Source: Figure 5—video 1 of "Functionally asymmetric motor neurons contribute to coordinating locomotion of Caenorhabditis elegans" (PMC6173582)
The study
The authors use optogenetics, behavioural analysis and calcium imaging to examine the AS class of cholinergic motor neurons in the ventral nerve cord, which innervate dorsal muscle and ventral inhibitory VD neurons, and their role in locomotion.

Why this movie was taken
To record calcium in AS neurons of a moving, unparalysed worm on a 1% agar pad under a cover slip. AS neurons express GCaMP6 (green, brighter when calcium rises) and mCherry (red, calcium-independent reference). Vulva muscles carry GFP, a bright marker that a motorised stage follows to keep the vulva in view, so the background moves rather than the vulva. The neurons analysed, AS6 (anterior) and AS7 (posterior), flank the vulva. Two side-by-side panels show the same field in false colour; the right, with the bright vulva muscles, is presumably the green channel and the left the red (not labelled). The strain is probably ZX2012 (lite-1 background). Playback is 0.35x (7 f/s), implying about 20 frames per second. No clock, scale bar or head/tail label.

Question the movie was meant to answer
What does the calcium signal in AS neurons do while the animal moves, and does it have any relation to body bending?

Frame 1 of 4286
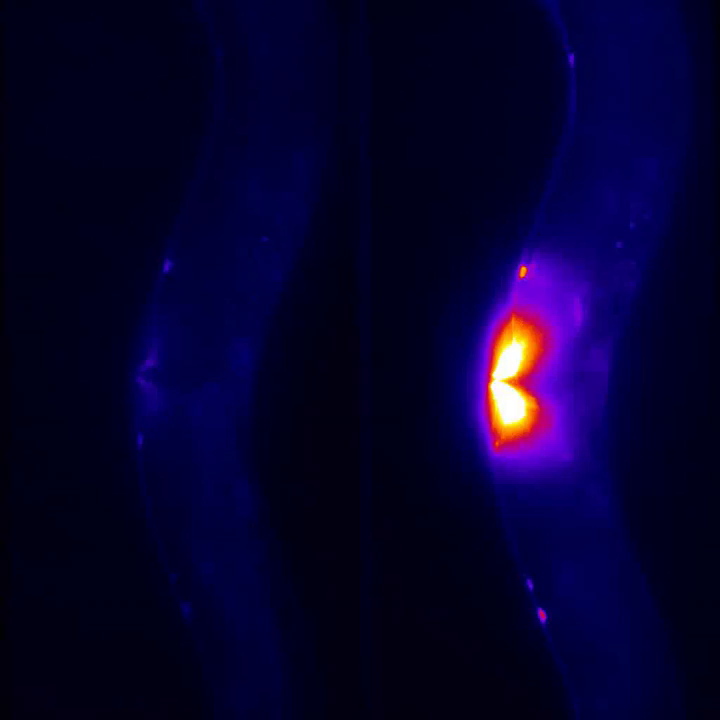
AS motor neurons sit in the ventral nerve cord, the thin line of cell bodies and processes along the vulval side of this worm. Each sends a commissure to the dorsal side and releases acetylcholine there, exciting dorsal muscle. It also excites VD neurons, whose GABA relaxes ventral muscle. An active AS neuron should therefore favour a dorsal bend, and premotor interneurons, including AVA and AVB, are known to drive it. The movie tests whether AS calcium rises and falls as bends travel along a freely moving body.

The worm is now caught mid-undulation. Around the vulva the ventral side is convex and the dorsal side shortened, a dorsal bend, while further along, toward the top of the view, the body curves ventrally. The GCaMP channel shows a bright soma on one side of the vulva and a dimmer pair farther off on the other; another soma sits at the vulval edge, within the muscle glow. Small mCherry spots mark matching cells. Which are AS6 and AS7 is uncertain without a head/tail label.

The vulva muscles shine because of constitutive GFP, so their brightness is not calcium, and their glare may inflate nearby readings. The bright soma near a dorsal bend fits AS activity, but one frame cannot separate activity from expression level.

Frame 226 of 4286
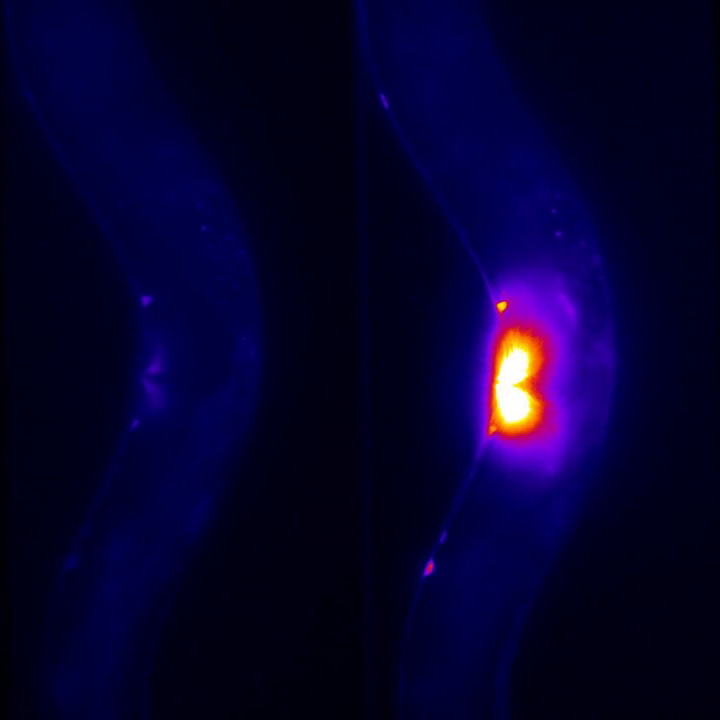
Ventral muscle around the vulva has shortened and dorsal muscle has lengthened, turning the starting dorsal bend into a ventral one. The change is gradual: the ventral bend seen earlier toward the upper part of the body travels down into the vulval region, and the dorsal bend moves on past it toward the lower pair of somata. As the ventral side contracts, the upper soma comes closer to the vulva and rounds up. If the worm is crawling forward, its head lies toward the top and that soma is probably AS6, but a reversal would flip this.

AS activity favouring dorsal bends predicts that the upper soma should dim here, yet its GCaMP signal stays high and may rise slightly. This weakens the earlier fit with a dorsal bend, but does not rule out bend-linked activity: the soma has moved nearer the GFP glare and its mCherry spot also looks a little stronger, suggesting compression or focus as alternatives. No clear calcium event is visible.

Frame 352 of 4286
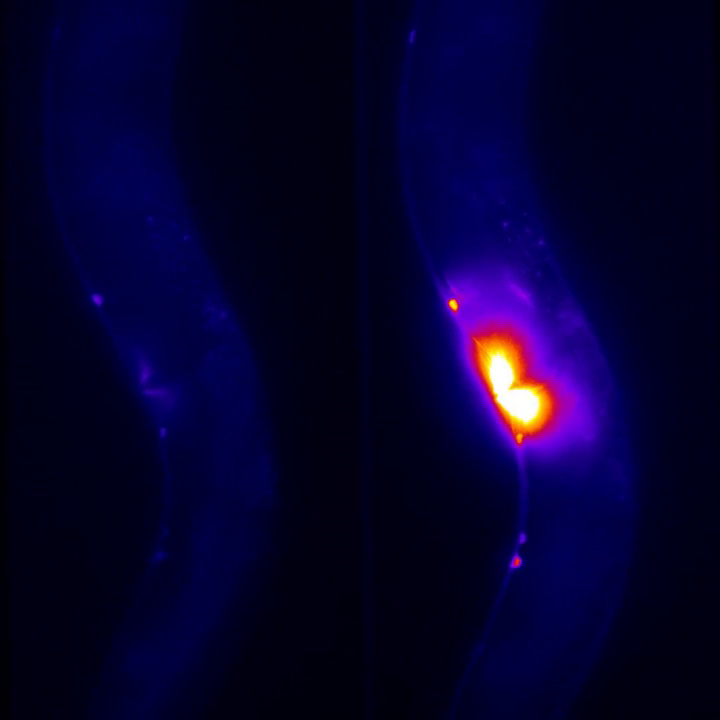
The bending wave keeps moving down the body: ventral muscle below the vulva shortens, so the deepest ventral bend now lies between the vulva and the lower pair of somata, which are drawn closer to the vulva. Behind it, the ventral cord above the vulva straightens and a new dorsal bend enters from the upper body. This steady travel over about 6 s, assuming 20 frames per second, is slow, perhaps because the cover slip resists movement. Its unchanged direction supports forward crawling, with the head toward the top and the upper soma as AS6.

The upper soma leaves the ventral bend and moves away from the vulva muscles, yet its GCaMP signal gains about 15%, so GFP glare does not explain its brightness. Its mCherry gains at least as much, which points to better focus or shape rather than calcium. The brighter lower soma and the soma at the posterior vulval edge also gain GCaMP, by roughly a fifth and a third, while their mCherry rises too, by more in the lower soma. A rise that accompanies the ventral bend is therefore present in several cells at once, but the reference follows at least part of it, so it is not yet a calcium rhythm.

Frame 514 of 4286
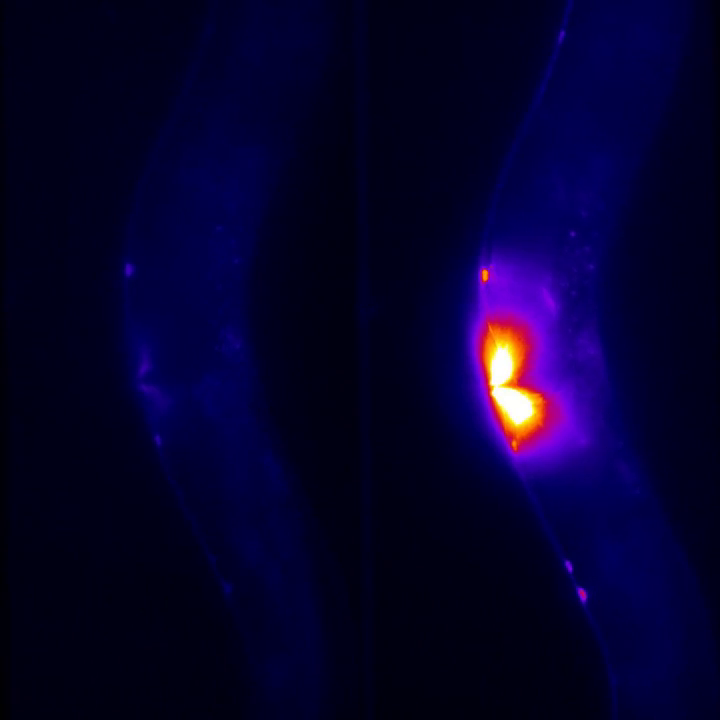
The dorsal bend that entered from the upper body has now reached the vulva. Dorsal muscle here has shortened while ventral muscle has lengthened, so the upper soma, probably AS6, lies near the outside of the bend. The ventral cord stretches: this soma and the lower pair both move farther from the vulva, while the ventral bend passes on toward the tail. The vulval region is close to its starting phase, so a cycle takes somewhat more than 25 s at 20 frames per second, slow but still a continuous forward wave.

If AS6 drove this bend strongly, its GCaMP should rise as dorsal muscle shortens. Instead the soma narrows along the cord and its peak dims by about a quarter, and its mCherry weakens by the same proportion. The brighter lower soma also loses about a fifth of its GCaMP and a similar share of its mCherry. Because both reporters fall together in both cells, stretch or a shift in focus explains the change better than falling calcium. A small rise in the ratio, or one that preceded the bend, could still be hidden.

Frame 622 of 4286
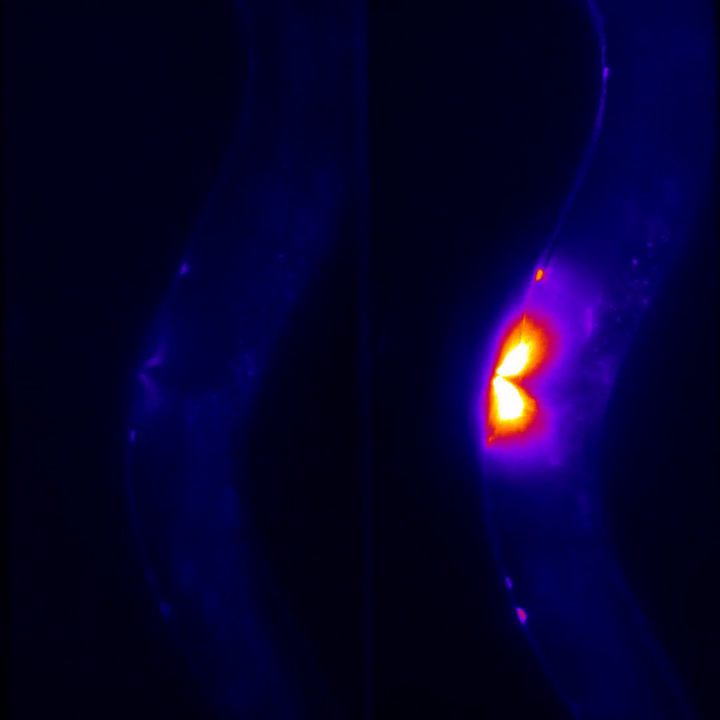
The dorsal bend has travelled past the vulva toward the tail, so dorsal muscle is now most shortened between the vulva and the lower pair of somata. This stretches the ventral cord there and carries the pair slightly farther from the vulva. Ahead of it, ventral muscle shortens as the next ventral bend enters from the upper body, drawing the faint soma near the top closer to the vulva. The bends keep their order and direction over about 5 s, again fitting slow forward crawling.

Probable AS6 passes from the outside of the dorsal bend into a straighter stretch, yet its GCaMP and mCherry stay nearly level, so no calcium event is evident. The soma on the posterior vulval edge differs: its GCaMP spot gradually becomes less distinct while its mCherry spot persists. That could be falling calcium during a dorsal bend, opposite to the simple prediction. However, the neighbouring muscle glow shifts as the vulva region rotates, so altered GFP background is at least as likely.

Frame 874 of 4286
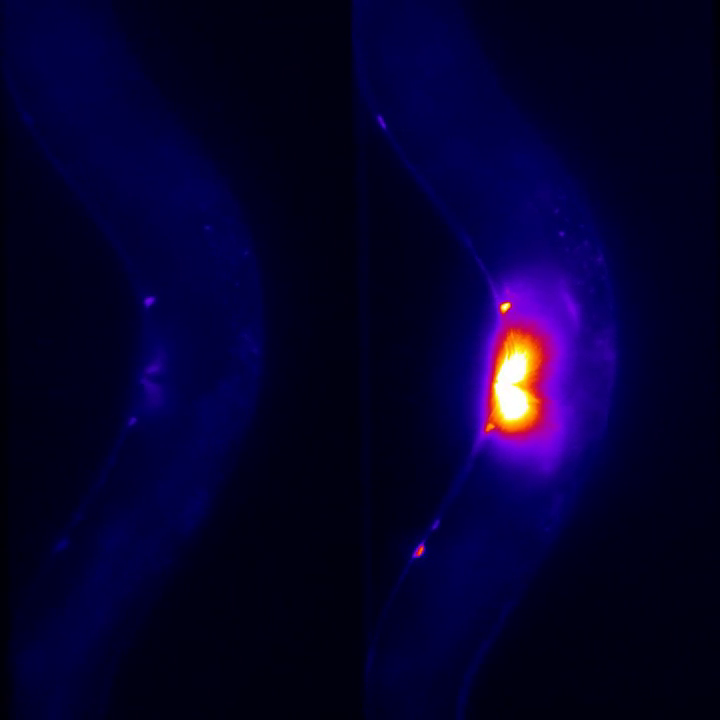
A ventral bend has travelled down from the upper body to the vulva: ventral muscle shortens first ahead of the vulva, then around it, while the previous dorsal bend leaves toward the tail. The cord shortens, drawing probable AS6 and the lower pair of somata toward the vulva. The upper end is already starting to curve dorsally, so the forward wave continues unbroken. About 32 s separates this ventral bend from the similar one seen earlier, still a slow rhythm.

As the bend arrives, GCaMP in probable AS6 rises gradually by about a quarter in total signal, and more at its peak as the soma becomes compact. This repeats the rise of the last ventral bend, opposite to the simple dorsal-bend prediction. However, mCherry rises at least as much, so the GCaMP/mCherry ratio does not increase and focus or shape probably accounts for the gain. The brighter cell of the lower pair also gains about a third in GCaMP, while its faint mCherry barely changes, so a calcium rise is a better candidate there. The posterior vulval soma becomes distinct again, but it sits within the muscle glare.

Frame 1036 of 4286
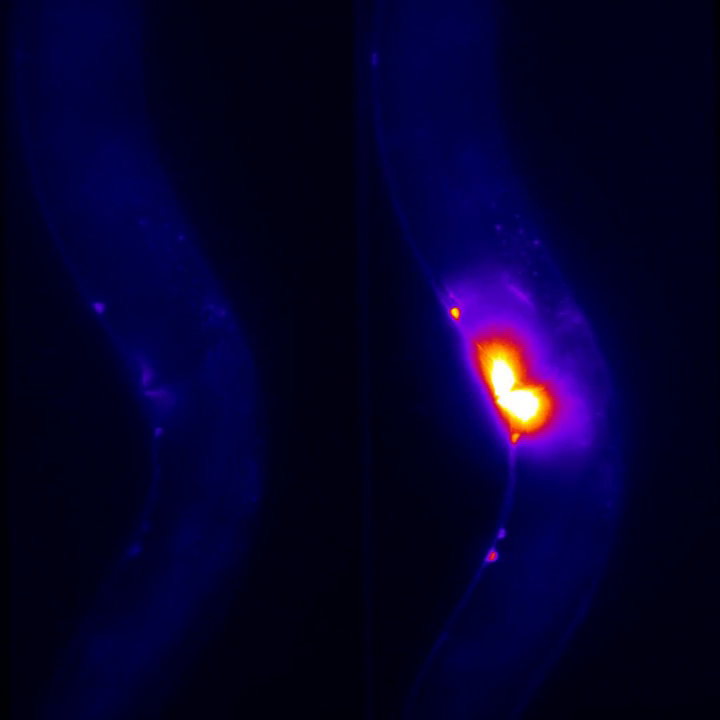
The ventral bend moves on from the vulva toward the tail, so ventral muscle is now most shortened between the posterior vulval edge and the lower pair of somata, which are drawn closer together. A dorsal bend follows in the upper body, stretching the cord between the faint upper soma and probable AS6. This steady progress over about 8 s repeats the earlier sequence, so forward crawling continues.

As the ventral bend leaves, probable AS6 moves about a quarter farther from the vulva muscles, becomes more compact and loses a little GCaMP signal, with a similar small loss of mCherry. Most of the gain made as the ventral bend arrived is kept, so leaving the muscle glare did not abolish it. The brighter lower soma also stays near its raised level, dimming by less than a tenth as the ventral bend reaches it. The cells therefore remain bright together although they sit at different phases of the wave, which suits a shared cause such as focus at least as well as local calcium signals. The posterior vulval soma stays distinct, with no clear calcium event.

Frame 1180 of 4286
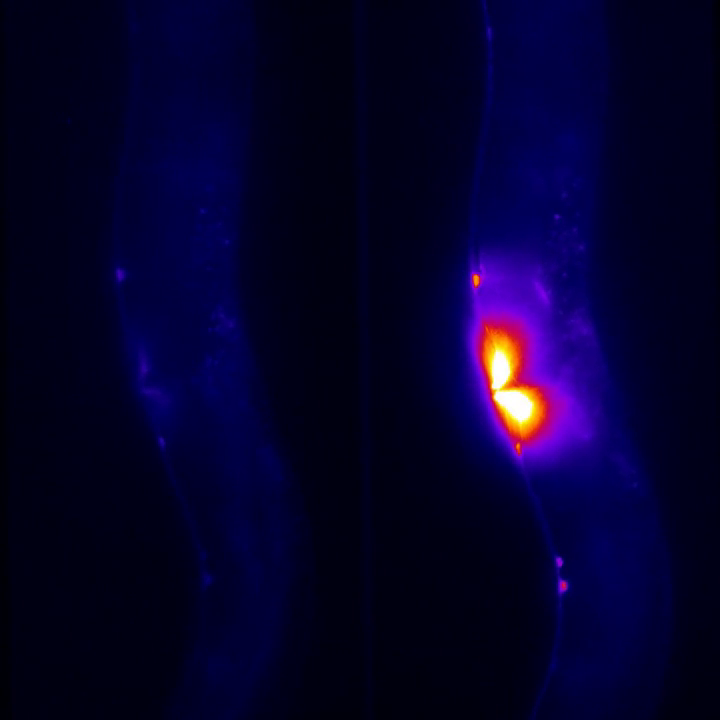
A new dorsal bend has moved down from the upper body to probable AS6, and its leading edge is reaching the vulva. Dorsal muscle shortens here while the ventral side lengthens, stretching the cord so that AS6 and the lower pair of somata move away from the vulva. The ventral bend ahead has passed on to the lower pair, and the uppermost cord begins to curve ventrally, so forward crawling continues at about 30 s per cycle.

As the dorsal bend arrives, probable AS6 narrows along the cord and its GCaMP peak falls gradually by about a quarter, much as in the previous dorsal bend. The mCherry spot weakens by about the same proportion, so stretch or focus can explain the fall. The repeat shows that the signal follows the bend cycle, but not that calcium does. The brighter lower soma also loses about a sixth of its GCaMP, with a similar mCherry loss, although its own segment still lies at the ventral bend. Its signal thus moves with that of AS6 rather than with its own bend.

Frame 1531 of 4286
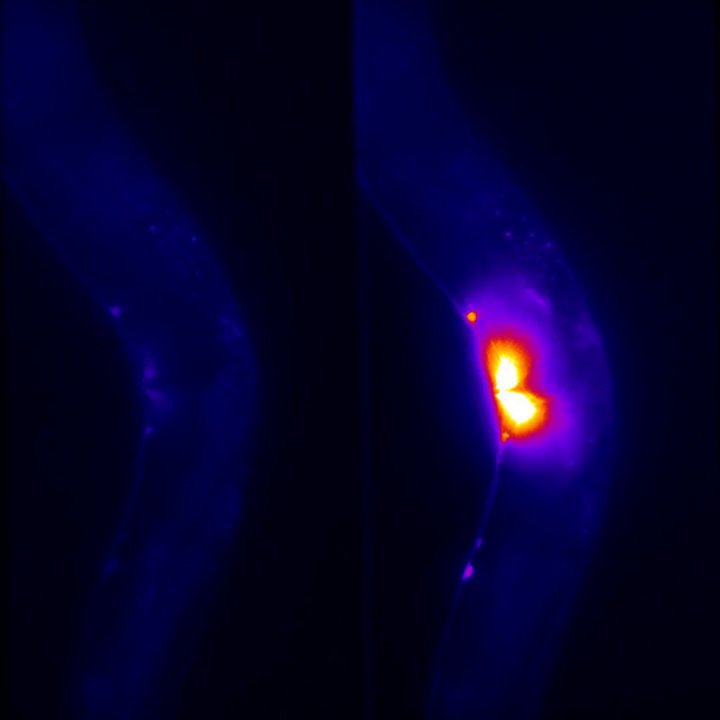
The forward wave completes another cycle. The dorsal bend slides past the vulva toward the tail, and a strong ventral bend follows from the upper body, reaching the vulva as ventral muscle here shortens. It comes about 30 s after the last matching ventral bend, at 20 frames per second, so the rhythm is slow but regular. Shortening of the cord draws probable AS6 more than a quarter closer to the vulva, and it rounds up. A more anterior soma, possibly AS5, briefly enters view as the upper body curves.

AS6 again follows the cycle: its GCaMP peak falls by about a fifth while the dorsal bend passes and recovers as the ventral bend arrives, though it does not regain the level of the previous ventral bend. Its mCherry falls and recovers in step, so focus or shape remains the simplest cause. The brighter cell of the lower pair loses GCaMP as the dorsal bend moves into its region, then regains part of it as the ventral bend nears. Its mCherry falls by even more and partly returns, so defocus contributes strongly, although a calcium fall is possible.

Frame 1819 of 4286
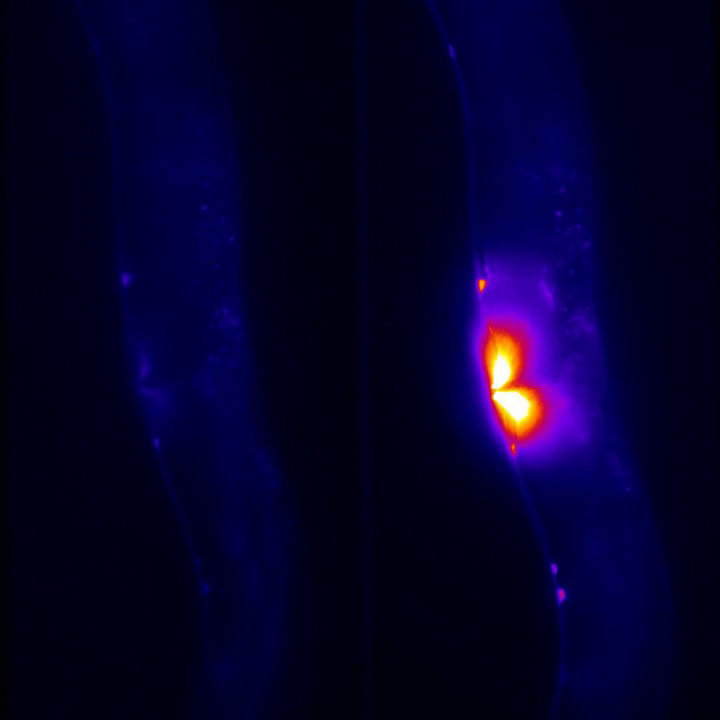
The ventral bend has passed from the vulva to the lower pair of somata, and a shallow dorsal bend has followed it down to probable AS6 and the anterior vulval region. The cord lengthens as ventral muscle relaxes, carrying AS6 about 30% farther from the vulva. At the top, the next ventral bend begins around a faint anterior soma. This stretch comes about 29 s after the last similar one, at 20 frames per second, so the forward rhythm holds, though this dorsal bend looks weaker.

AS6 elongates along the cord and dims by about 15% as the dorsal bend approaches, then recovers fully by the end. Its mCherry dips and then rises above its starting level, so the GCaMP/mCherry ratio ends about a fifth lower. Calcium could therefore be falling as the dorsal bend arrives, but sharper focus, which favours the compact mCherry spot, could lower the ratio too. The posterior vulval soma gains and then loses a little GCaMP as it moves in the muscle glare while its mCherry persists; reduced glare is likelier than a calcium fall. The brighter lower soma ends nearly level in GCaMP although the ventral bend has reached it.

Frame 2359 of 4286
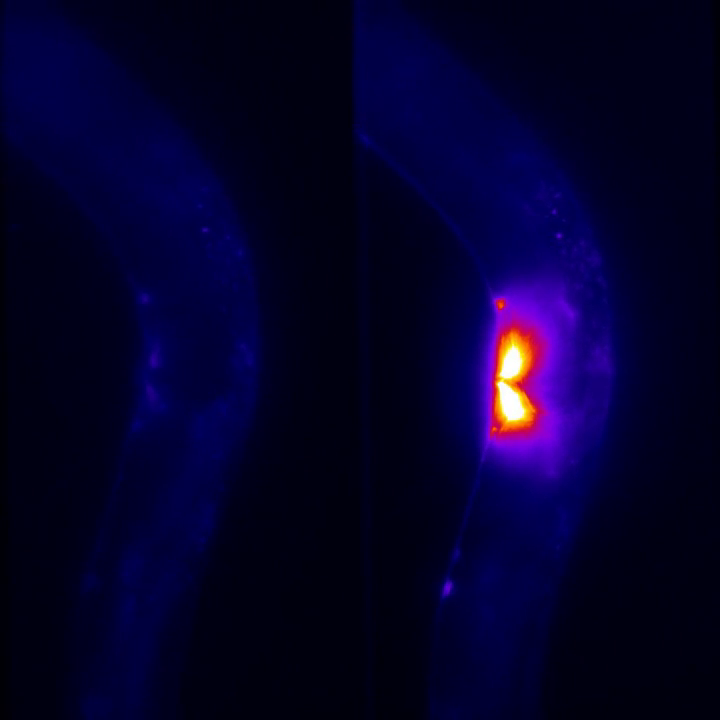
The forward wave carries more than a full cycle through the vulval region in about 27 s, at 20 frames per second. A shallow ventral bend passes the vulva, a dorsal bend follows, and then a much deeper ventral bend arrives from the upper body. Ventral muscle ahead of the vulva shortens strongly, drawing probable AS6 about 30% closer. The two ventral bends reach AS6 about 24 s apart, so the rhythm has quickened somewhat from about 30 s, although the first of them was shallow and the wave itself travels slowly.

GCaMP in AS6 falls gradually by about half, is lowest as the dorsal bend reaches the cell, and partly recovers in the deep ventral bend. This is again opposite to the simple prediction. Yet mCherry fades by at least as much and returns in parallel, the soma blurs, and the fall begins during the shallow ventral bend, so focus explains it better than calcium. The lower pair ends dimmer in GCaMP, with blurred mCherry, so defocus is likely there too.

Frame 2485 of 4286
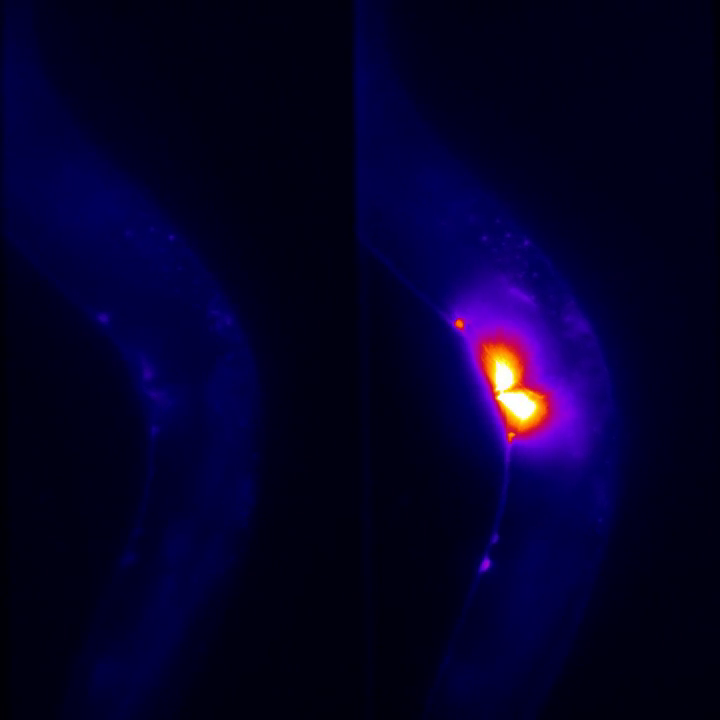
The forward wave carries the deep ventral bend from just ahead of the vulva through it and toward the lower pair of somata. Ventral muscle behind the vulva now shortens, drawing that pair nearly 20% closer, while ventral muscle in the upper body relaxes, so the cord there straightens and begins to curve dorsally at the top. This takes about 6 s at 20 frames per second. Probable AS6 keeps its distance from the vulva, since its segment was already shortened.

AS6 gains about 30% at its GCaMP peak as the ventral bend passes, continuing the recovery in the last note, and its mCherry gains about as much. The brighter lower soma brightens more, by about a third in total GCaMP and more at its peak, again with a matching rise in its faint mCherry. The posterior vulval soma becomes more distinct in both channels, but more so in GCaMP. A rise shared by three cells and both reporters points mainly to better focus or a turn of the body. A modest calcium rise before the next dorsal bend remains possible on top of it.

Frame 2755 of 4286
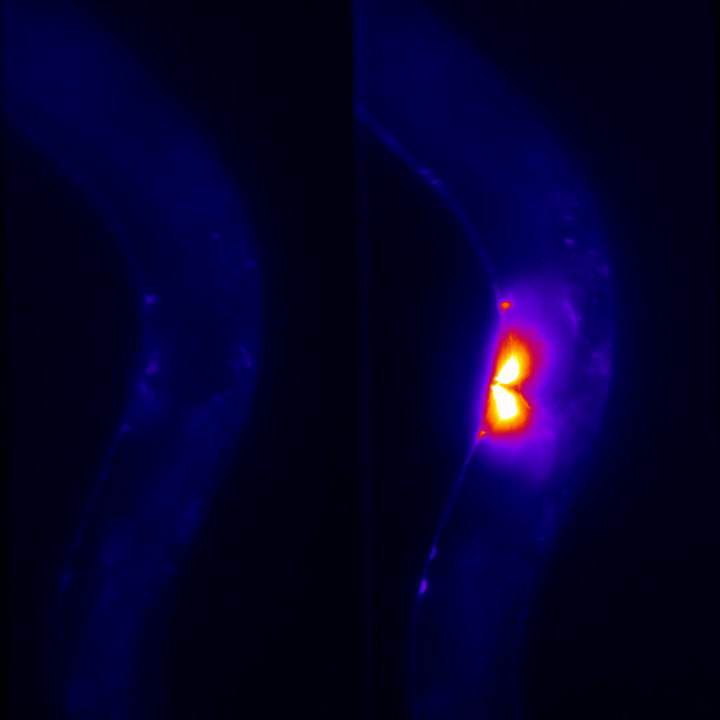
The bending wave reverses direction, so the worm has probably switched from forward to backward crawling. For about 7 s (at 20 frames per second), the ventral bend continues past the vulva to the lower pair of somata. It stalls for about 2 s, then retraces its path to the vulva and probable AS6 in under 5 s, as a dorsal bend enters from the tail side. The return is clearly faster than the outward passage. Command neurons such as AVA, which drive reversals, have probably taken over from AVB, though neither is seen here.

AS6 moves away from the vulva and returns. Its GCaMP first rises, then falls by about a quarter within roughly 2–3 s as the wave turns back. The brighter lower soma rises and falls with it but more steeply, losing nearly half of its peak as the cord there stretches by about a quarter. Their mCherry drops at the same time and by a larger fraction, and the posterior vulval soma dims in both channels. This is the sharpest change so far, but its simultaneous appearance in both reporters and all three cells points to a change of focus or a roll of the body at the switch, not to calcium. Unlike during forward travel, the returning ventral bend does not brighten AS6.

